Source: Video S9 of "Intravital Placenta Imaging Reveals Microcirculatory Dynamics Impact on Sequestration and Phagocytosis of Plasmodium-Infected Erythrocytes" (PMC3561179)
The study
The authors use two-photon microscopy in living, anaesthetised pregnant mice to watch malaria-infected red blood cells in the placental labyrinth, where maternal blood spaces lie next to fetal-derived trophoblast. BALB/c females mated to CFP-expressing males were infected with GFP-expressing Plasmodium berghei ANKA on gestational day 13 and imaged on day 18.

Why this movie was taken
It is one of several close-up recordings of individual infected cells near placental tissue. Blue/cyan is CFP, placental tissue of fetal origin (fetal red cells lack CFP). Green is GFP, infected red cells. The blood fluid is not shown in colour here; in the same kind of images the paper describes maternal blood spaces as black, though not every dark area is identified. The arrow marks the infected cell of interest. Single focal plane, about 1.8 s per frame according to the methods; printed clock 0.00 to 1.95 min; the file contains repeated frames. Scale bar 20 µm.

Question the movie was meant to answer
How does the marked infected cell behave in relation to the placental tissue and the other infected cells over time?

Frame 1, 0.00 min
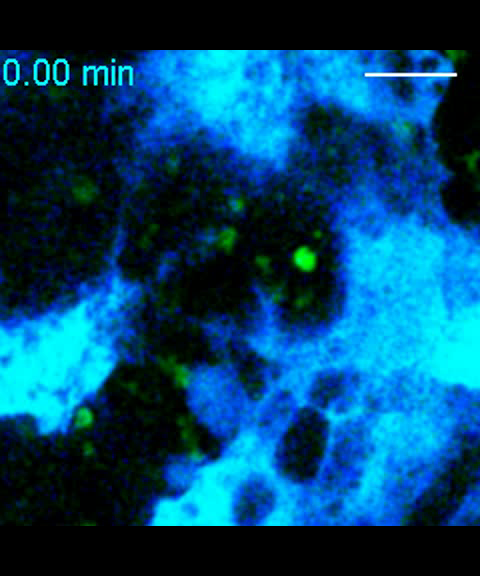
The placental labyrinth is the exchange organ of the mouse placenta. Maternal blood percolates through sinusoids lined by fetal trophoblast, and three trophoblast layers plus fetal endothelium separate it from fetal capillary blood. CFP, inherited from the father, marks the fetal-derived tissue. Uninfected maternal red cells carry no reporter, and fetal red cells lack CFP, so a dark area could be either bloodstream. Those holding GFP-positive parasites are most likely maternal.

Normally, flow carries red cells through in moments. In malaria, infected cells can linger by adhering to trophoblast, by being caught in slow flow, or by being engulfed. Following one cell at about 1.8 s per frame should show whether it stays, rolls, or leaves.

At the start, infected cells vary in brightness, probably reflecting parasite stage and depth in the focal plane. One bright, compact parasite, about 5 µm across, lies within an upper dark space. In the lower space, a ring-like infected cell sits against the trophoblast edge, while fainter, drawn-out GFP signals border a rounded CFP-positive bulge opposite, perhaps cells moving during the scan. No arrow is visible yet, and contact in one plane cannot establish adhesion; persistence against moving neighbours would be stronger evidence.

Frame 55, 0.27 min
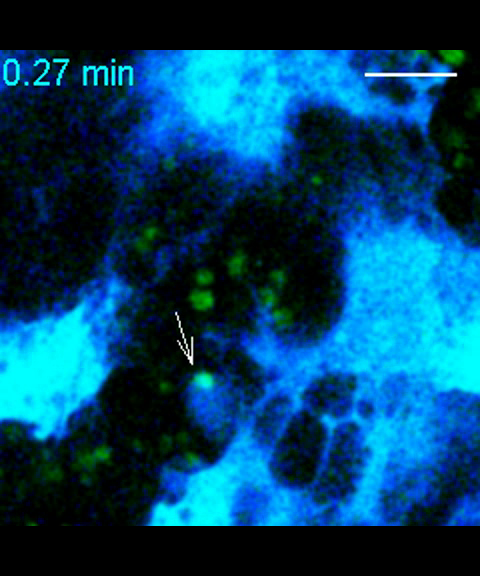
Maternal blood is flowing slowly through these spaces, and it has carried one infected cell to the trophoblast bulge. The bright cell from the upper space can be followed in steps of roughly 2–3 µm/s, about 40 µm in 16 s, until it reaches the tip of the CFP-positive bulge, where the arrow now marks it. Fainter infected cells trail it in the same general direction, so the two dark spaces are connected and their motion probably reflects shared plasma flow. That pace is sluggish, as expected in a wide, branching blood space.

The ring-like cell seen earlier against the trophoblast is no longer there, so that contact was brief, or the cell left the focal plane.

The marked cell's GFP now overlaps the bulge's CFP. It could be touching the trophoblast, lying over it within the optical section, or starting to be captured. Arrival alone cannot show adhesion or uptake; the test is whether it stays while other cells pass.

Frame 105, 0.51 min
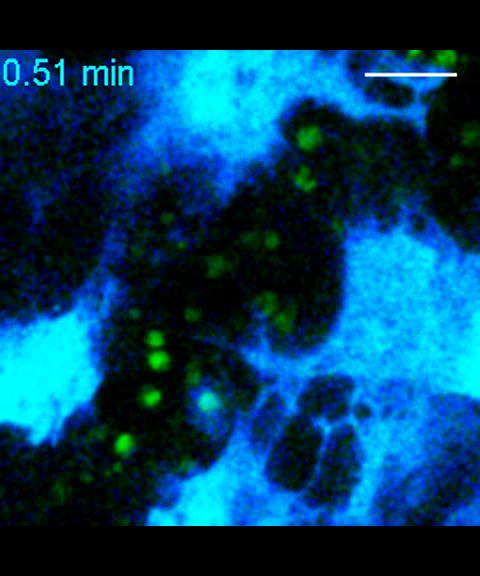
Maternal blood keeps flowing past the CFP-positive bulge, where the marked infected cell has nearly stopped. The cell barely leaves the tip for the first few seconds, then travels about 5 µm inward, roughly 4 µm of it beyond the tissue's own drift, so CFP now surrounds its compact GFP signal. Meanwhile infected cells in the open blood space drift past at roughly 2 µm/s and new ones follow, so flow has not stopped.

Retention beside moving neighbours could mean capture. However, the bulge itself is fading: it loses about a third of its CFP in this interval and its tip recedes by about 1 µm, continuing a loss that began before the cell arrived. The optical section is therefore probably sliding off the bulge, or the bulge is withdrawing. The cell may simply lie over it or in a fold of its surface. Early uptake is possible, but phagocytosis in other cells usually takes minutes. The GFP stays compact, with no sign of parasite breakdown.

Two fainter infected cells also linger at the trophoblast spur across the space, without evident engulfment, suggesting adhesion or sheltered flow there.

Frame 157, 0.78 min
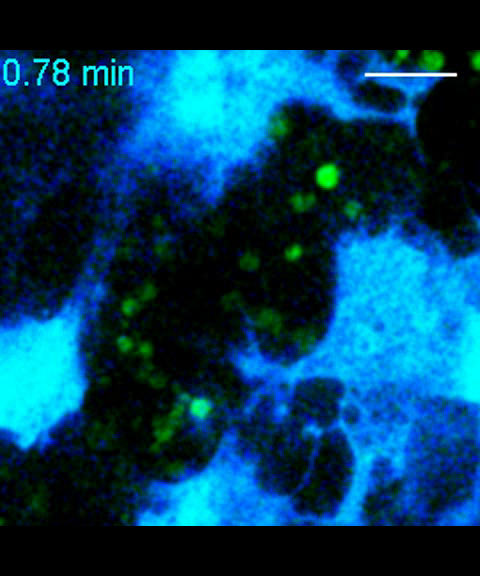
The marked infected cell stays at the same trophoblast site for another 16 s, while blood still carries other infected cells past. One neighbour drifts about 8 µm in the first 7 s and soon disappears from the plane, and new infected cells follow it. The marked cell shifts only about 2 µm, and the spur and the tissue partitions move by the same amount in the same direction, so it is essentially fixed relative to the tissue. Attachment or trapping explains this better than slow flow alone.

Uptake is less likely than capture alone would suggest: the CFP around the cell falls by about half and patches to one side, while the GFP stays bright. The blood space widens and nearby partitions change at the same time, so the optical section is probably leaving the bulge, although a CFP-positive process may also be withdrawing. Compact GFP gives no sign of parasite destruction.

By the end, faint, drawn-out GFP lies beside the marked cell, probably from several faint infected cells close together or partly out of focus. The cells at the spur still linger, suggesting several sites of retention.

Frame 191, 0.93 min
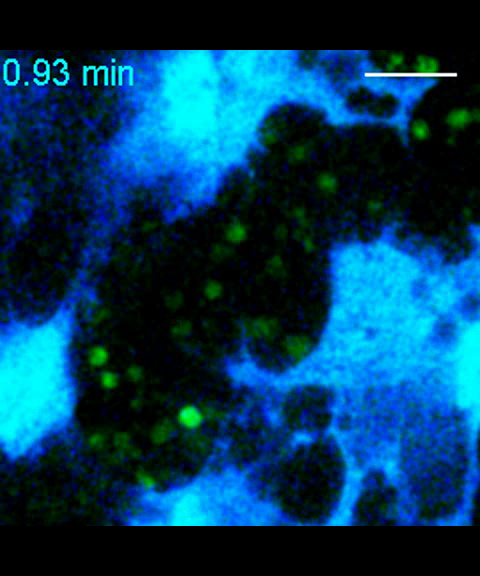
The placental tissue still holds the marked infected cell while maternal blood moves past. Over about 9 s the cell shifts almost 3 µm, but neighbouring trophoblast partitions drift by a similar amount in the same direction, so it is essentially fixed relative to the tissue. A bright infected cell upstream travels about 23 µm (roughly 2.5 µm/s) and dims as it probably leaves the plane. Others slide along the opposite wall at 1–2 µm/s, so retention is selective, and attachment or local trapping explains it better than stalled flow.

Engulfment now has weaker support. The marked cell's CFP halo fades almost completely, leaving compact, bright GFP in the dark space. The earlier inward movement therefore need not have been uptake; a thin process may have withdrawn, or the optical section may have shifted, since a fine partition nearby also disappears. The cell could still be tethered above or below this plane. Two faint cells at the spur persist, suggesting a second retention site.

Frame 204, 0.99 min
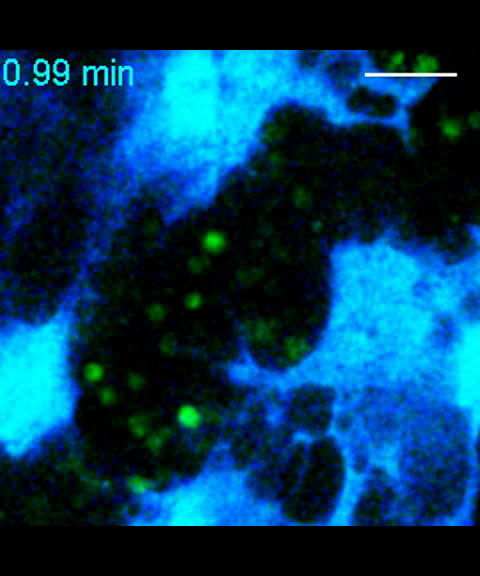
The marked infected cell stays put while maternal blood keeps moving around it: over about 3.6 s it shifts only a fraction of a micrometre, whereas the bright infected cell upstream travels about 5.5 µm (roughly 1.5 µm/s). Two cells sliding along the opposite trophoblast wall cover 3-4 µm, about 1 µm/s, as expected where flow slows near a surface. Slow near-wall flow alone therefore cannot explain the marked cell's arrest; a tether, or a sheltered pocket above or below this plane, probably holds it.

The fine CFP-positive partition that had vanished nearby is visible again, so its loss was probably a small focal shift rather than tissue remodelling. CFP around the marked cell rises faintly for one image and then falls again, as a back-and-forth shift of the optical section would produce. Its compact GFP still lies in dark space, so engulfment gains no support here.

The two faint cells at the spur also barely move, strengthening the case for a second retention site.

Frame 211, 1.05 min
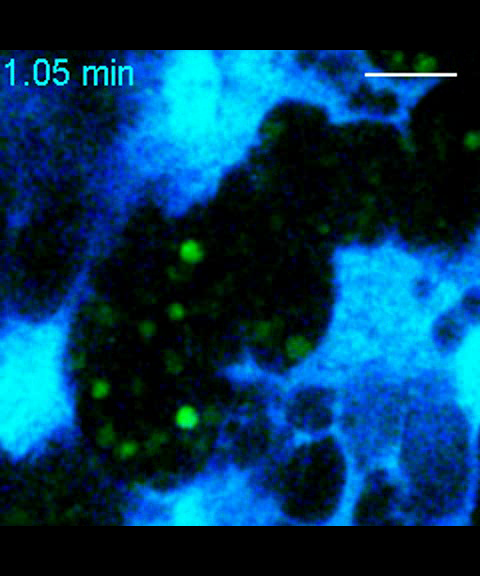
The marked infected cell remains arrested while maternal blood keeps flowing past it. Over about 3.6 s it shifts roughly 0.5 µm, within the tissue's own small drift, while the bright infected cell upstream travels about 5 µm (1.5 µm/s) and a cell along the opposite trophoblast wall about 4 µm (1.1 µm/s).

Moving cells head mainly toward the lower end of the space on the side away from the marked cell. Two faint GFP signals close beside the marked cell also seem to stay nearly in place. If these are other infected cells, the spot may be a sheltered eddy or small cluster, so a tether on the marked cell alone is less certain. The spur pair is still there too.

The fine trophoblast partition fades again and nearby cavities change outline, pointing to back-and-forth focal shifts, perhaps from breathing, rather than remodelling. The marked parasite stays bright and compact without a CFP rim, so this plane still shows no engulfment.

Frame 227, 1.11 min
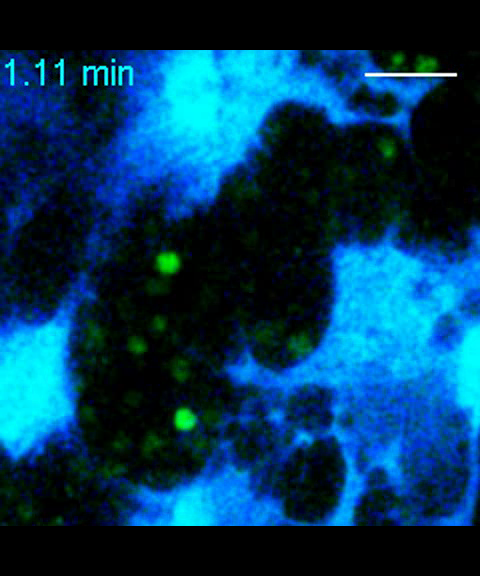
Maternal blood keeps draining past the marked infected cell, and a second infected cell now brakes close to it. The marked cell shifts only about 0.6 µm in 3.6 s, while the bright infected cell upstream travels a little over 5 µm (about 1.5 µm/s) and two smaller ones between them about 4.5 µm. All three movers head toward the opposite trophoblast wall, so the main current probably bypasses the marked cell.

A faint infected cell that had been drifting in beside the spur at about 1.4 µm/s drops to about 0.4 µm/s, roughly 10 µm from the marked cell, while upstream blood keeps its speed. A second cell slowing on the same side favours a sheltered pocket behind the spur over a tether peculiar to the marked cell, although both could act.

The infected cells that were sliding along the opposite wall fade near the lower end of the space, probably because the blood turns out of the plane there. A focal shift may add to this, since the spur pair also dims without moving away and the trophoblast edges change slightly. The marked parasite remains compact and bright, with no CFP rim to suggest engulfment.

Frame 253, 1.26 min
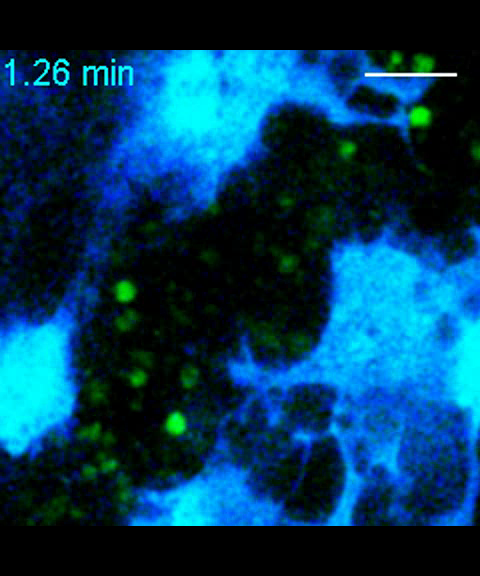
The marked infected cell is no longer quite arrested: it creeps about 2 µm in 9 s toward the open stream, while the surrounding trophoblast hardly shifts. A loose tether, slow rolling or drift in sheltered blood would all fit; firm adhesion or uptake fits less well. Its GFP stays compact, without a CFP rim.

The faint neighbour that braked beside the spur also moves only about 2 µm in this time and then nearly stops, about 10 µm from the marked cell. Two infected cells creeping together make local shelter more likely.

Maternal blood also loses speed across this part of the space. The bright upstream cell slows from about 1.6–1.8 to 0.8 µm/s as it nears the opposite wall, and a smaller cell below it from about 1.4 to 0.3 µm/s. Wall drag may contribute, but slowing of both suggests a local fall in flow, so the contrast with the marked cell shrinks.

Other faint signals beside the marked cell have mostly faded. The spur pair persists dimly. Further upstream, another infected cell still advances at about 1 µm/s, and a bright newcomer enters the plane and lingers beside a thin trophoblast partition, where contact remains unproven.

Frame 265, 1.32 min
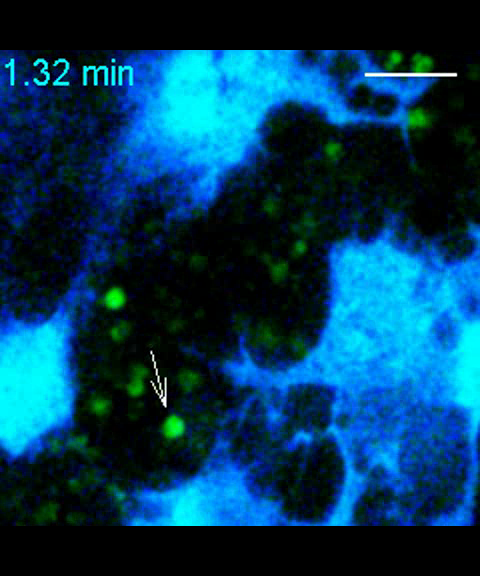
Slow maternal blood still moves infected cells past the marked one, which lags behind the stream. The marked cell shifts a little under 1 µm in 3.6 s, partly with a small tissue drift, while the bright infected cell nearing the opposite trophoblast wall moves about 2.7 µm (0.7 µm/s) and its faint companion about 3 µm. The smaller cell below them speeds up from roughly 0.3 to 0.6 µm/s, and cells farther upstream advance at about 1 µm/s, so the earlier slowing has not become a stall.

A faint infected cell between the marked cell and the trophoblast spur also moves less than 1 µm. Two slow neighbours on the same side favour a sheltered low-flow pocket, probably behind the spur, although loose tethering of the marked cell remains possible. Its GFP stays compact, without a CFP rim, so engulfment gains no support.

The newcomer at the thin upstream partition has stayed but dims; nearby cavities also change outline, so a focal shift may explain the dimming.

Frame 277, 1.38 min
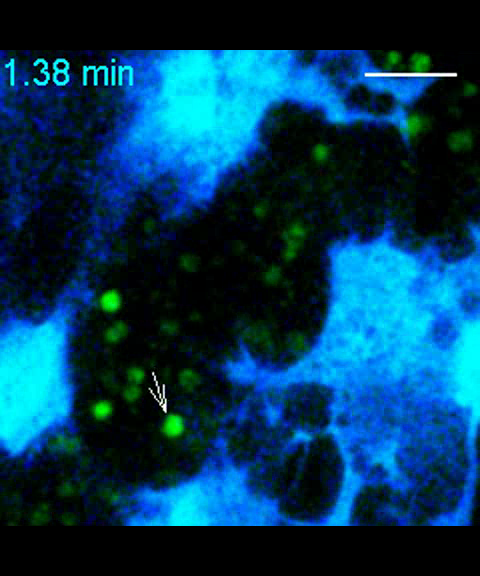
Maternal blood slows further here, so stasis now helps to hold infected cells in place. Over 3.6 s, cells in the upstream stream advance about 2–2.5 µm (0.6–0.7 µm/s, down from about 1 µm/s). The bright cell near the opposite trophoblast wall moves only about 1.2 µm (0.3 µm/s), part of it with tissue drift. The smaller cell below it drops to a similar pace and brightens, probably as it comes into the focal plane.

The marked cell shifts about 0.4 µm, no more than the tissue itself, and the faint cell between it and the spur also stays put. With neighbours nearly as slow, its stillness says less about adhesion than when blood streamed past. A tether and a low-flow pocket both remain possible, and resumed flow would be the better test. Its GFP is still compact, without a CFP rim.

The infected cell at the thin upstream partition shifts just over 1 µm but remains there, so its earlier dimming was not departure. More infected cells appear beyond it, so supply continues.

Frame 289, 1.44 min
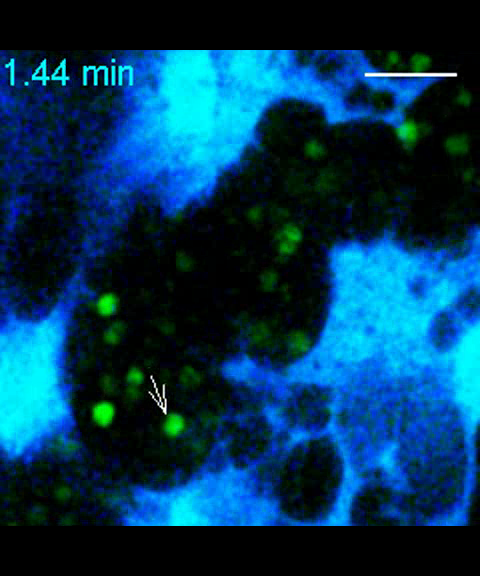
Maternal blood has slowed to a creep here, and most infected cells now move barely faster than the tissue around them. Over 3.6 s, cells in the upstream stream advance only about 0.6–1.3 µm (0.2–0.4 µm/s, down from 0.5 µm/s or more). The bright cell by the opposite trophoblast wall and the one below it each shift about 1 µm, little more than the wall outline itself.

The marked cell moves only about 0.2 µm, and its dimmer neighbours below the wall cell are almost as still. Stasis alone could now explain its lack of movement, so this interval does not help separate a tether from sheltered blood. Its GFP remains compact, with no CFP rim.

The infected cell at the thin upstream partition slips almost 2 µm, faster than most others, which argues against firm adhesion there. The spur pair persists. The spur outline and fine partitions change together, again fitting a small focal shift rather than remodelling.

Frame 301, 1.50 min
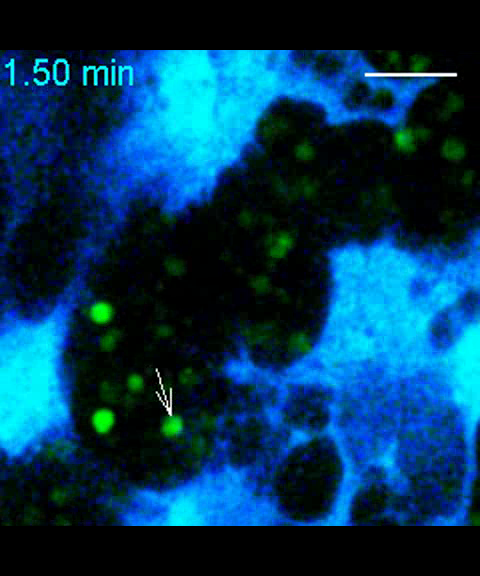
Maternal blood picks up slightly after its near-stall, and the marked infected cell barely responds. Over 3.6 s, upstream infected cells advance about 2 µm (0.5–0.6 µm/s). The bright cell beside the opposite trophoblast wall moves about 2 µm, going faster in the second half, and the smaller and brighter cells farther down that side each move about 1.4 µm. These cells still travel in near-wall blood, so none is firmly attached.

The marked cell shifts only about 0.5 µm, close to the small tissue drift, so stasis alone explains its position less well than it did a moment ago. However, the faint cell between it and the spur lags equally, which still favours a sheltered pocket on this side; a loose tether remains possible. The marked GFP stays compact, without a clear CFP rim.

The infected cell at the thin upstream partition slips almost another 2 µm, strengthening the case against firm adhesion there. The spur pair remains fixed, making it the more convincing retention site.

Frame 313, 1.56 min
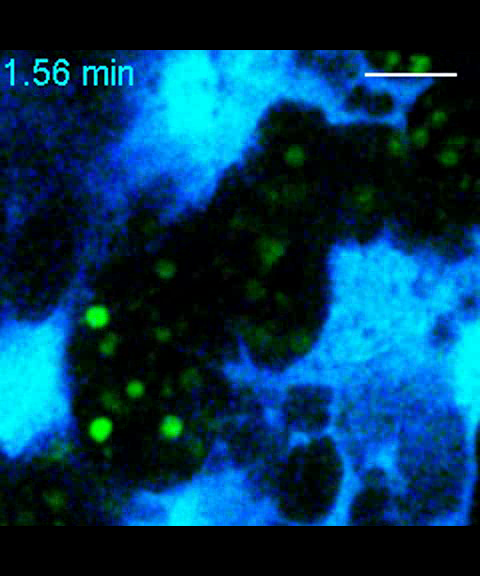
Maternal blood keeps creeping through this space, and the marked infected cell, no longer arrowed, again lags behind it. Over 3.6 s, upstream infected cells advance about 2 µm (0.5–0.7 µm/s). The brightest cell near the opposite trophoblast wall covers nearly 2 µm, and a smaller cell about 12 µm from the marked one moves 1.5 µm. The marked cell shifts about 0.4 µm, no more than the tissue edges.

With a neighbour that close still moving, any sheltered pocket cannot extend far into the stream. Yet the faint cell toward the spur, at a similar distance on the other side, moves less than 1 µm, so a steep fall in flow behind the spur explains the lag as well as a loose tether. The marked GFP stays compact, without a CFP rim.

The cell at the thin upstream partition probably slips another 2 µm and dims, consistent with passing contact, while the spur pair stays put. Trophoblast outlines on both sides change slightly, probably another small focal shift.

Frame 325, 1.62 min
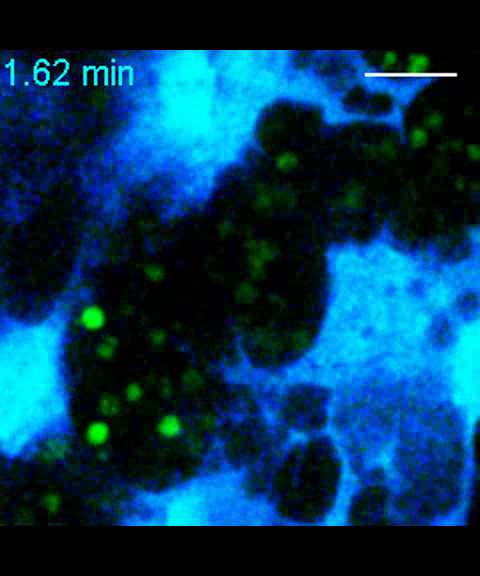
Maternal blood keeps creeping in from upstream but loses its speed again in the lower part of this space, so the marked infected cell is now less of an exception. Over 3.6 s, infected cells in the upper and middle stream advance 2–2.6 µm (0.6–0.7 µm/s). By contrast, the two brightest cells near the opposite trophoblast wall each shift only about 1 µm, close to the wall's own drift, and the smaller cell nearer the marked one covers about 0.8 µm, half its previous step.

The marked cell moves about 0.4 µm, no more than the tissue, and the faint cell on its spur side is equally still. Slow blood across the lower region, perhaps leaving above or below this plane, could explain all of them, so the interval does not help separate a tether from low flow. The marked GFP remains compact, without a CFP rim.

The cell at the thin upstream partition has nearly faded from view, consistent with passing contact, though a focal shift could contribute. The spur pair also dims and blurs, without visibly moving off.

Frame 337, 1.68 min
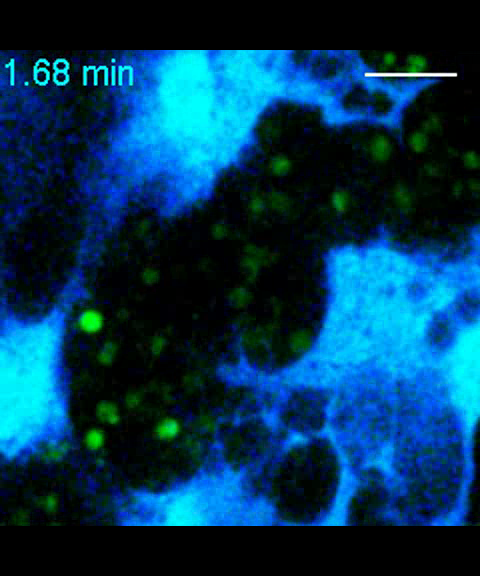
Maternal blood nearly stalls for the first 1.8 s, then carries infected cells forward again, including those in the lower space that had seemed stagnant. Upstream cells advance about 1.3–1.6 µm, mostly in the second half. Two small cells upstream of the lower wall cell move nearly 2 µm and that wall cell about 1.5 µm, so low flow across the whole lower region is a weaker explanation than it was.

The marked infected cell shifts about 0.7 µm, much of it shared with local tissue drift. It lags again once flow resumes, which fits a loose tether or a small sheltered pocket, though the pulse is too brief to decide. Its GFP stays compact, without a CFP rim.

Several upstream infected cells and one in the rounded trophoblast recess brighten, while one of the small lower cells dims and the fine CFP-positive partitions change outline. A focal shift probably contributes, so these cells need not all be new arrivals.

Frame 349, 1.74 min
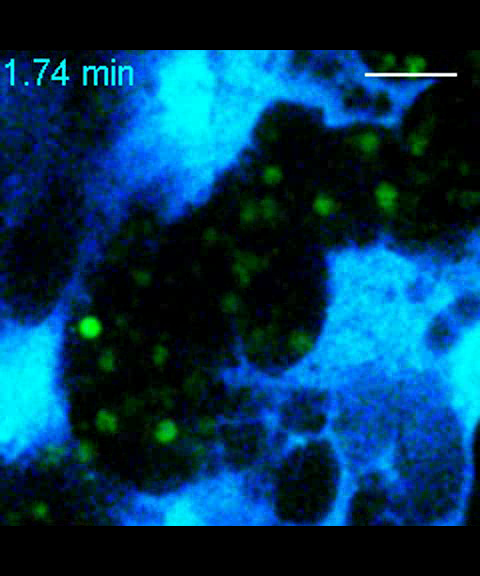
Maternal blood speeds up again and keeps draining past the marked infected cell, restoring the contrast that the near-stall had blurred. Over 3.6 s, upstream infected cells advance about 2.5–3.5 µm (up to 1 µm/s), and small cells in the lower space about 1.5–2.3 µm. The lower wall cell slips over 3 µm into the gap between two trophoblast masses, dimming as it goes, while an infected cell beyond the gap moves about 2.5 µm the same way. This space therefore probably has an outlet partly within the plane, rather than draining only above or below it.

The marked cell creeps about 1 µm, spread over both halves of the interval, although the wall cell about 16 µm away is being carried off. The faint cell on its spur side also stays, so a sheltered pocket away from the outlet stream explains the lag as well as a loose tether. The marked GFP remains compact but has begun to dim, as have other cells in the lower space, so it may be leaving the focal plane. No CFP rim appears, so engulfment gains no support. An infected cell in the rounded trophoblast recess also holds its position.

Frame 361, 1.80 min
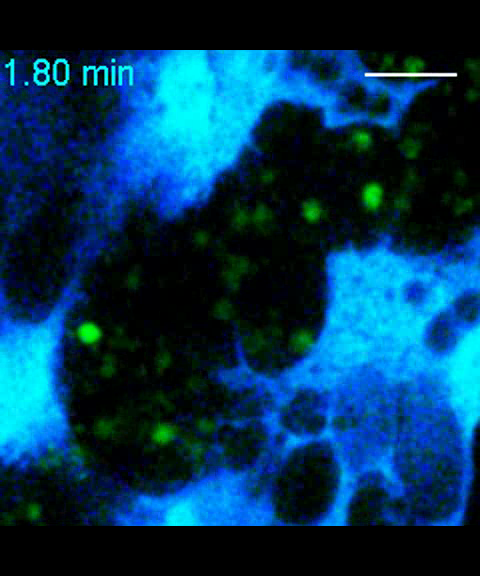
Maternal blood keeps flowing steadily in from upstream, while the marked infected cell creeps behind it rather than staying fully arrested. Over 3.6 s, the two brightest upstream cells each advance about 3 µm (0.8 µm/s). In the lower space the pace falls: small cells there cover about 1.6–1.8 µm and the bright cell along the opposite trophoblast wall about 1.2 µm, all still drifting toward the outlet gap. An infected cell beyond the gap moves on about 1.4 µm, supporting that exit route.

The marked cell shifts roughly 0.8 µm in the outlet direction while nearby trophoblast hardly moves. Slow drift at the edge of a sheltered pocket, or slipping on a loose tether, fits this better than firm adhesion. Its faint spur-side neighbour and the cell in the rounded recess stay nearly fixed, so local shelter probably matters. The marked GFP stays compact without a CFP rim.

Several lower cells dim as fine trophoblast outlines change, so a focal shift may contribute; dimming alone does not show departure.

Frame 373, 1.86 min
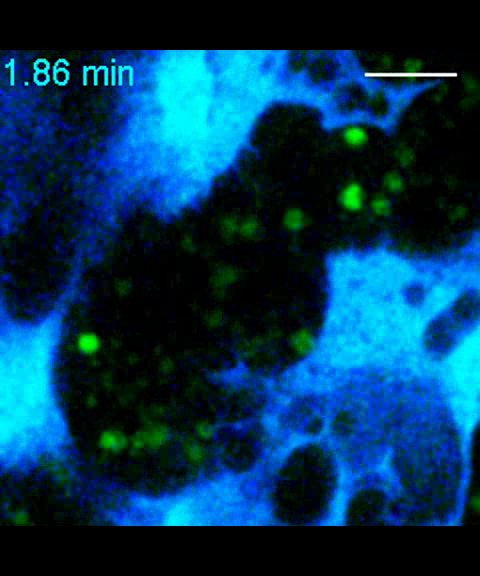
Maternal blood speeds up again, yet the marked infected cell still lags, although its position is now harder to read. Over 3.6 s, the bright upstream cell and the one ahead of it each advance about 4.3 µm (1.2 µm/s, up from 0.8), the bright cell along the opposite trophoblast wall about 2.3 µm, and the cell beyond the outlet gap about 3 µm.

The marked cell most likely shifts only about 1–1.5 µm toward the outlet. Its GFP keeps dimming, as it has for some seconds, and in the last 1.8 s it also becomes drawn out while a bright neighbour appears about 10 µm ahead. That neighbour is probably a faint cell coming into focus; the marked cell would have to jump at roughly 6 µm/s to be it. Trophoblast partitions near the spur fade at the same moment, so a change of focal plane explains the dimming better than parasite breakdown.

The faint spur-side neighbour and the recess cell stay nearly fixed, so local shelter still fits as well as loose tethering. No CFP rim suggests engulfment.

